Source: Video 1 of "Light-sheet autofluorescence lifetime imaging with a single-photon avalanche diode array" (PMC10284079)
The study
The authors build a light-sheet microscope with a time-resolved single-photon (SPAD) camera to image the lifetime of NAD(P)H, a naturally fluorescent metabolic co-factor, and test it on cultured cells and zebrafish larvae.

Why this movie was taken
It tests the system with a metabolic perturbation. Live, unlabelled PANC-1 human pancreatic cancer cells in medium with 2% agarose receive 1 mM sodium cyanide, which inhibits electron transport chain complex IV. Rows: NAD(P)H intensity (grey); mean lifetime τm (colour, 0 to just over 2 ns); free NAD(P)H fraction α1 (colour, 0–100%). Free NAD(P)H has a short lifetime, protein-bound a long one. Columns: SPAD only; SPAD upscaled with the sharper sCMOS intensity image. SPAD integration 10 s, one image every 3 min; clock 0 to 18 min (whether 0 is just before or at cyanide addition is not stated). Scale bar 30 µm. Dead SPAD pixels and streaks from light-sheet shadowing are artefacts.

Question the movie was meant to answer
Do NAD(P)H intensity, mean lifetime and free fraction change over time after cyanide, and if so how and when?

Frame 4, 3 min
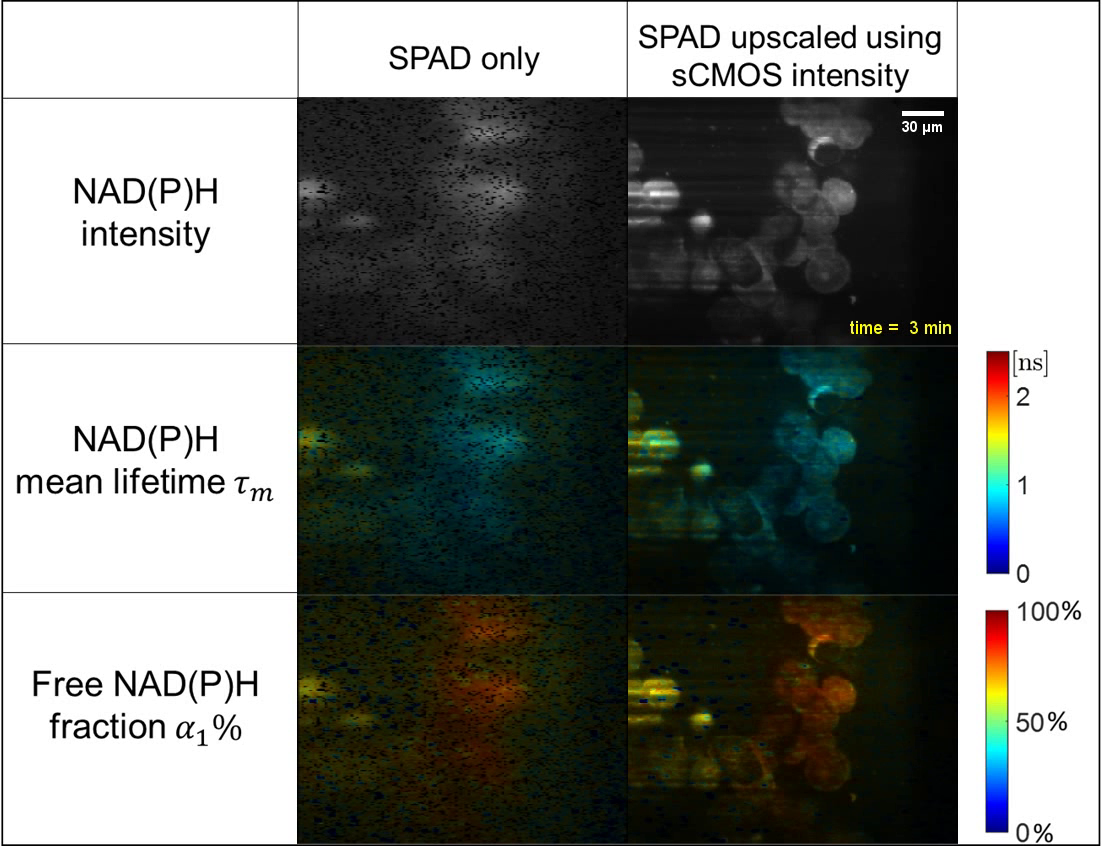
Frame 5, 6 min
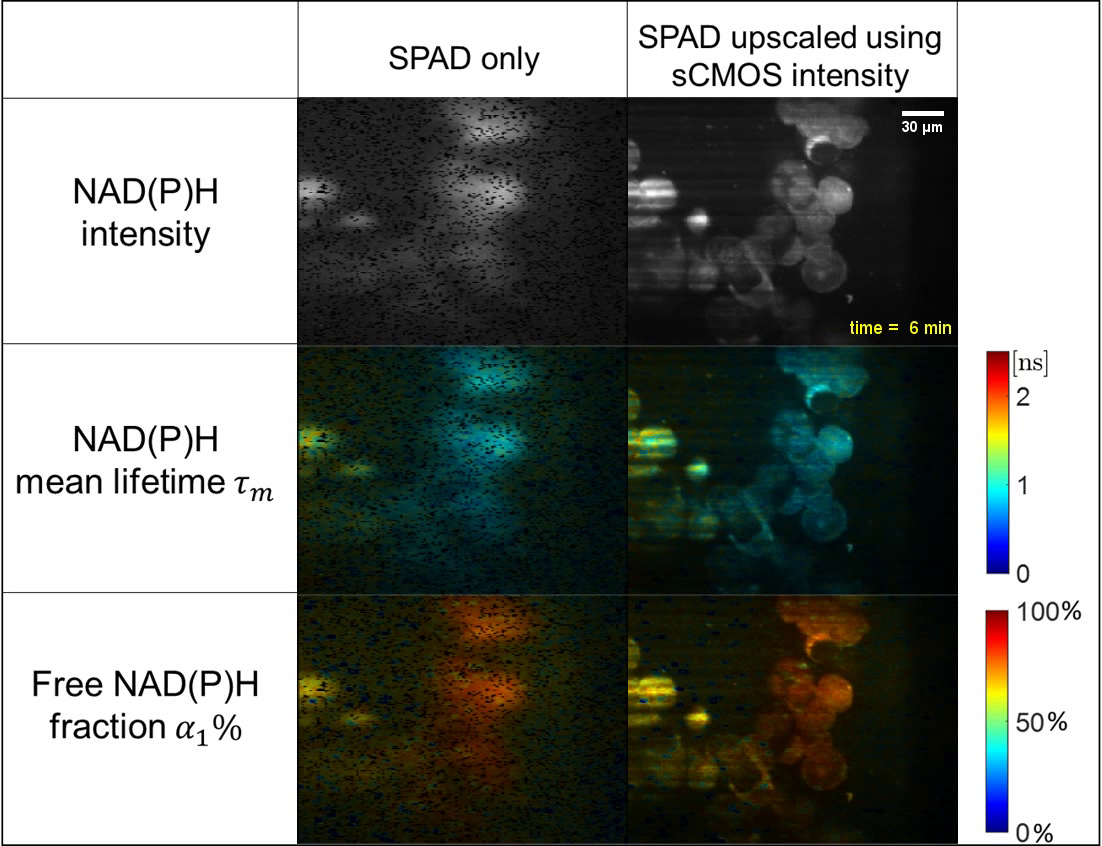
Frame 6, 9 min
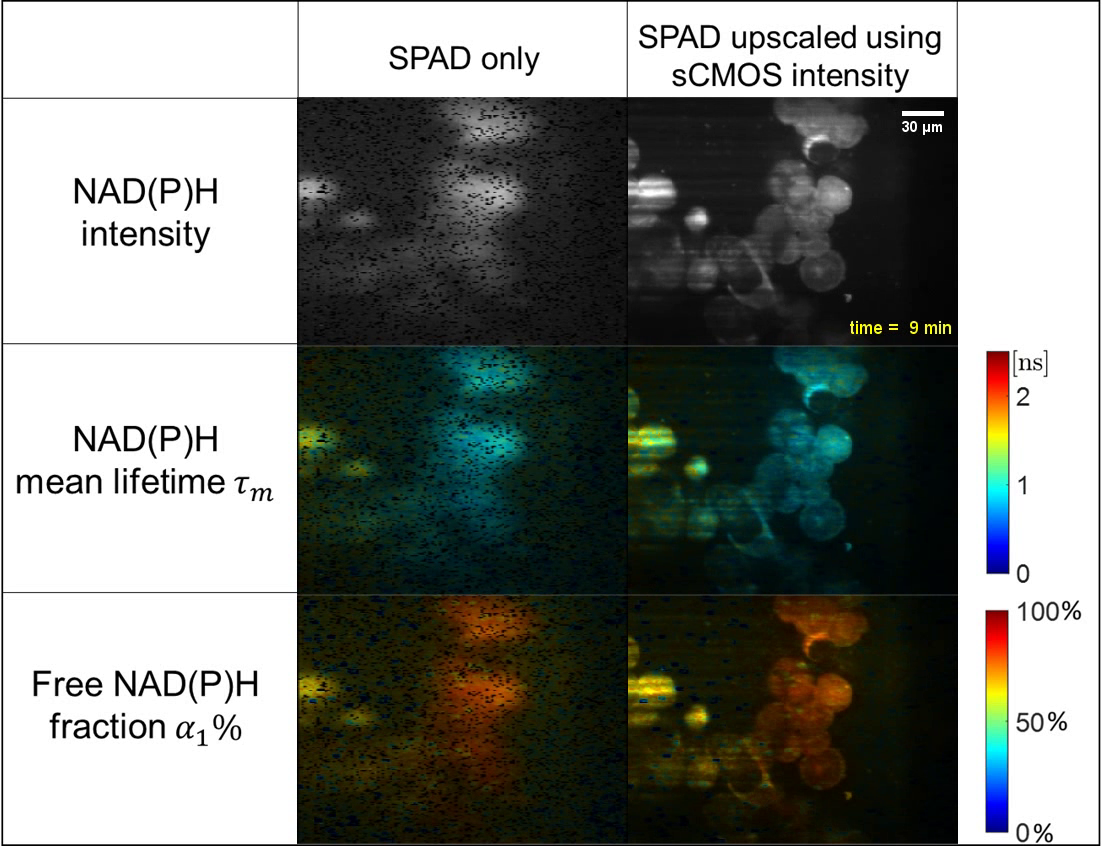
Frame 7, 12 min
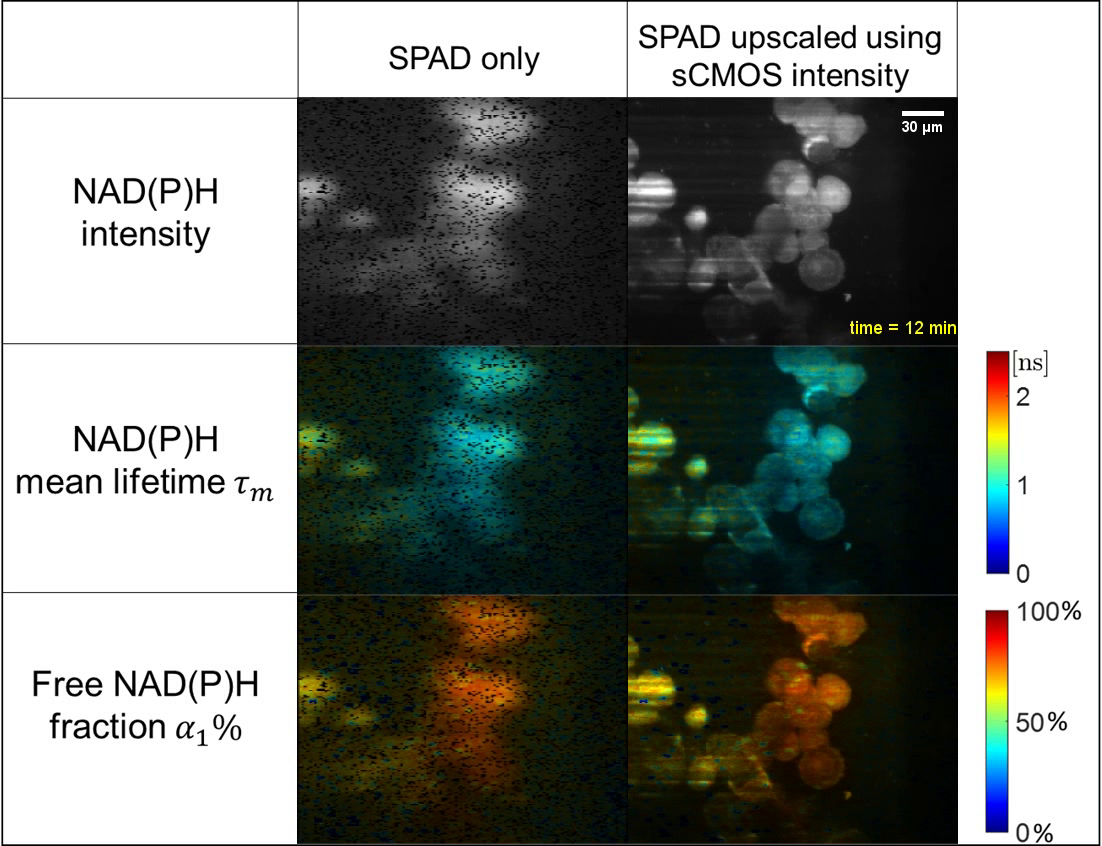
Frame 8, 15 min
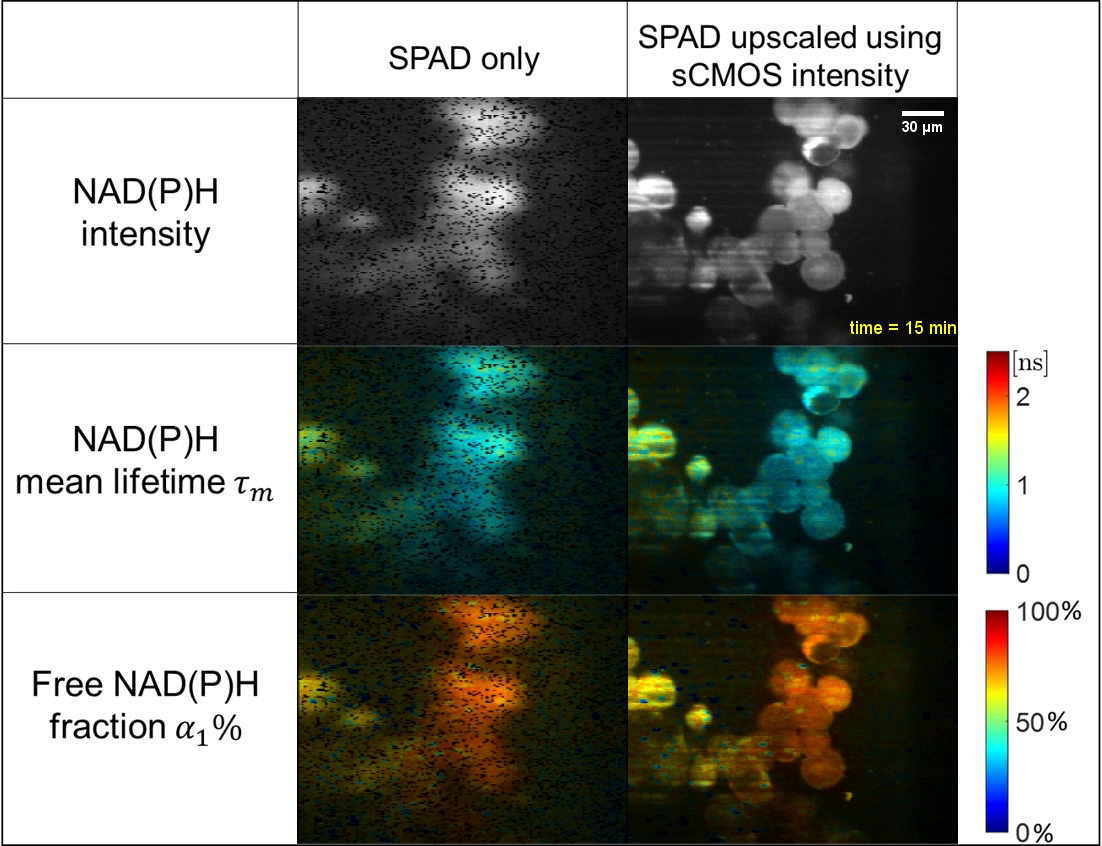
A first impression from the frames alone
The NAD(P)H pool grows several-fold while its free/bound balance hardly moves. Seen: after the dim first image the cluster's SPAD display signal above background rises about threefold (3 to 18 min), yet lifetime stays near 1 ns and free fraction near 75%. Known: blocking complex IV should raise NADH, and published cyanide tests usually report a shift toward free cofactor and shorter lifetime. Inference: a rise this large without a shift needs either new NADH filling binding sites in proportion, opposite changes in mitochondria and cytosol that cancel in each blurred SPAD pixel, or a rise that is partly optical (better focus, more excitation) and so leaves composition untouched. The last option matters most, because the metabolic readout itself did not change.

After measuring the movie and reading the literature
Cells brighten, lifetime-map colours stay nearly constant
In one untreated-control-free cyanide recording, all 13 cell sites measured grew brighter between 3 and 18 minutes while their colour-coded lifetime and free-cofactor maps hardly changed, but the paper's own plots show a shift towards free cofactor, so the maps cannot prove that the metabolic balance stayed still.

Three tests this claim needs cannot be run: there is no vehicle control, no raw photon data and no z-stack. The paper's own quantification also went against it. What follows describes one movie.

Cyanide stops complex IV, so NADH that can no longer be oxidised should accumulate. The first reader saw strong brightening without a colour change. Both are in the pixels. From 3 to 18 min, 13 of 13 sites brighten on both cameras. The mid and top cells rise about 3.6-fold above neighbouring medium, but peripheral objects rise much less. In the SPAD maps free fraction changes by less than 5 points at 13 of 13 sites, and lifetime by at most 0.14 ns. Lifetime drifts upwards at 10 of 13, the opposite of the expected response. Synthetic maps show that the free-fraction decoding is reliable to about 2 points.

The reader's preferred rival, an optical rise, is weakened but not removed. Medium is almost steady on two cameras after 3 min while cells brighten, which excludes a general rise in excitation or gain. Sharpness does not improve after 3 min. Yet it did improve from 0 to 3 min, cells move, and a small particle brightens as well. Repeated ultraviolet exposure is also untested as a cause. The 0 min image is not comparable: SPAD medium jumps 1.6- to 1.8-fold by 3 min while sCMOS medium changes much less.

Fig. 5 plots the same experiment. Intensity rises, lifetime falls from about 1.5 to 1.15 ns and free fraction rises from about 48 to 64%, each reported as significant. From 6 to 18 min lifetime is nearly level while intensity climbs about 1.65-fold. The plots and maps disagree: at 0 min no plotted value exceeds about 64%, whereas the mapped cluster decodes to 73% and is orange-brown in Fig. 5e. My simulations of low signal and medium dilution gave mixed directions and did not reproduce the plotted shift. I cannot say which display is right.

The nearest paper opened, PMC6803634, found bound fraction falling only from 0.20 to 0.18 at the same dose, so a small shift is precedented. Rotenone in oocytes gave a large NADH rise with a clear shift (PMC8935353), so it is not a rule.

I conclude that the brightening is seen and already plotted. NADH accumulation is the likeliest cause, inferred rather than tested. The constancy belongs to the maps and is not a secure statement about metabolism. The other movie is irrelevant.

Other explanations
1. Excitation or gain rise after 3 min: about 3%. Against: near-steady medium on both cameras. For 0 to 3 min a SPAD-specific acquisition difference is likely, because SPAD medium jumped 1.6-1.8x.
2. Cells or stage moving through the 9 um sheet: about 12% as main cause. For: frame-to-frame shifts up to 2.6 px, cells rearrange, and a small particle brightens too (integral 2300 to 4925). Uniform medium cannot exclude it. Against: 13 of 13 sites rise, and sharpness does not improve after 3 min.
3. Light-induced autofluorescence from repeated 375 nm exposure (about 280 J/cm2 per image, Table 2): about 20%. No vehicle control; not excluded.
4. Low signal or medium dilution contributing to the plotted early shift: about 30% as a contributor (can coexist). Simulation with constant true alpha1 of 75% is mixed: fixed medium gives 68 to 73% from 400 to 2060 counts after binning (right direction, too small); one unbinned high-dark case gives tau_m 1.23 to 0.97 ns with unchanged median alpha1; several cases without medium go the other way (for example alpha1 86 to 73%). It does not reproduce the plotted 16-point change.
5. Opposite mitochondrial and cytosolic changes cancelling in blurred pixels: about 5%; untested, not resolvable.

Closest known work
Nearest: PMC6803634 (opened). Mouse myoblasts, 1 mM cyanide 30 min: bound fraction 0.20 to 0.18, described as minor. Same: dose, small free/bound change. Differs: no particular intensity difference, separate groups not a time course. What is left as new: only brightening during a nearly constant map, in one recording, and contradicted by the source plots.
PMC5304149 (opened): KCN, 3D Caco-2; alpha1 65.65 to 69.13%, tau2 falls. Small shift; no brightening time course in the passages read.
PMC10342207 (opened): MCF7 with cyanide; clear shift to free.
PMC8935353 (opened): oocytes with rotenone; dramatic mitochondrial NADH rise with significant bound-ratio and long-lifetime change. Against the headline as a general rule.
PMC5145803 (opened): review; cyanide maximally reduces mitochondrial NADH and, in one study cited, shortens bound lifetime.
PMC13752439 (opened): low counts degrade biexponential fits.
PMC13759530 (opened): perspective on interpreting NADH lifetimes; no cyanide time course found.
PMC8093439 and PMC12519055 (opened): no matching passages found.

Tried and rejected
General excitation or gain rise after 3 min: rejected by medium on two cameras. Saturation in the cluster: rejected. Compression or dimness shifting decoded alpha1: synthetic control says no. Pixel-mask choice explaining the alpha1 mismatch: masks with and without left objects give 72.5-73.4% at 0 min. Low-count or medium bias explaining the whole plotted alpha1 shift: mixed directions, too small. Small particle as a stable reference: failed, it brightens. Sharpness as proof of constant focus: holds only from 3 min, since it rose from 0 to 3 min.

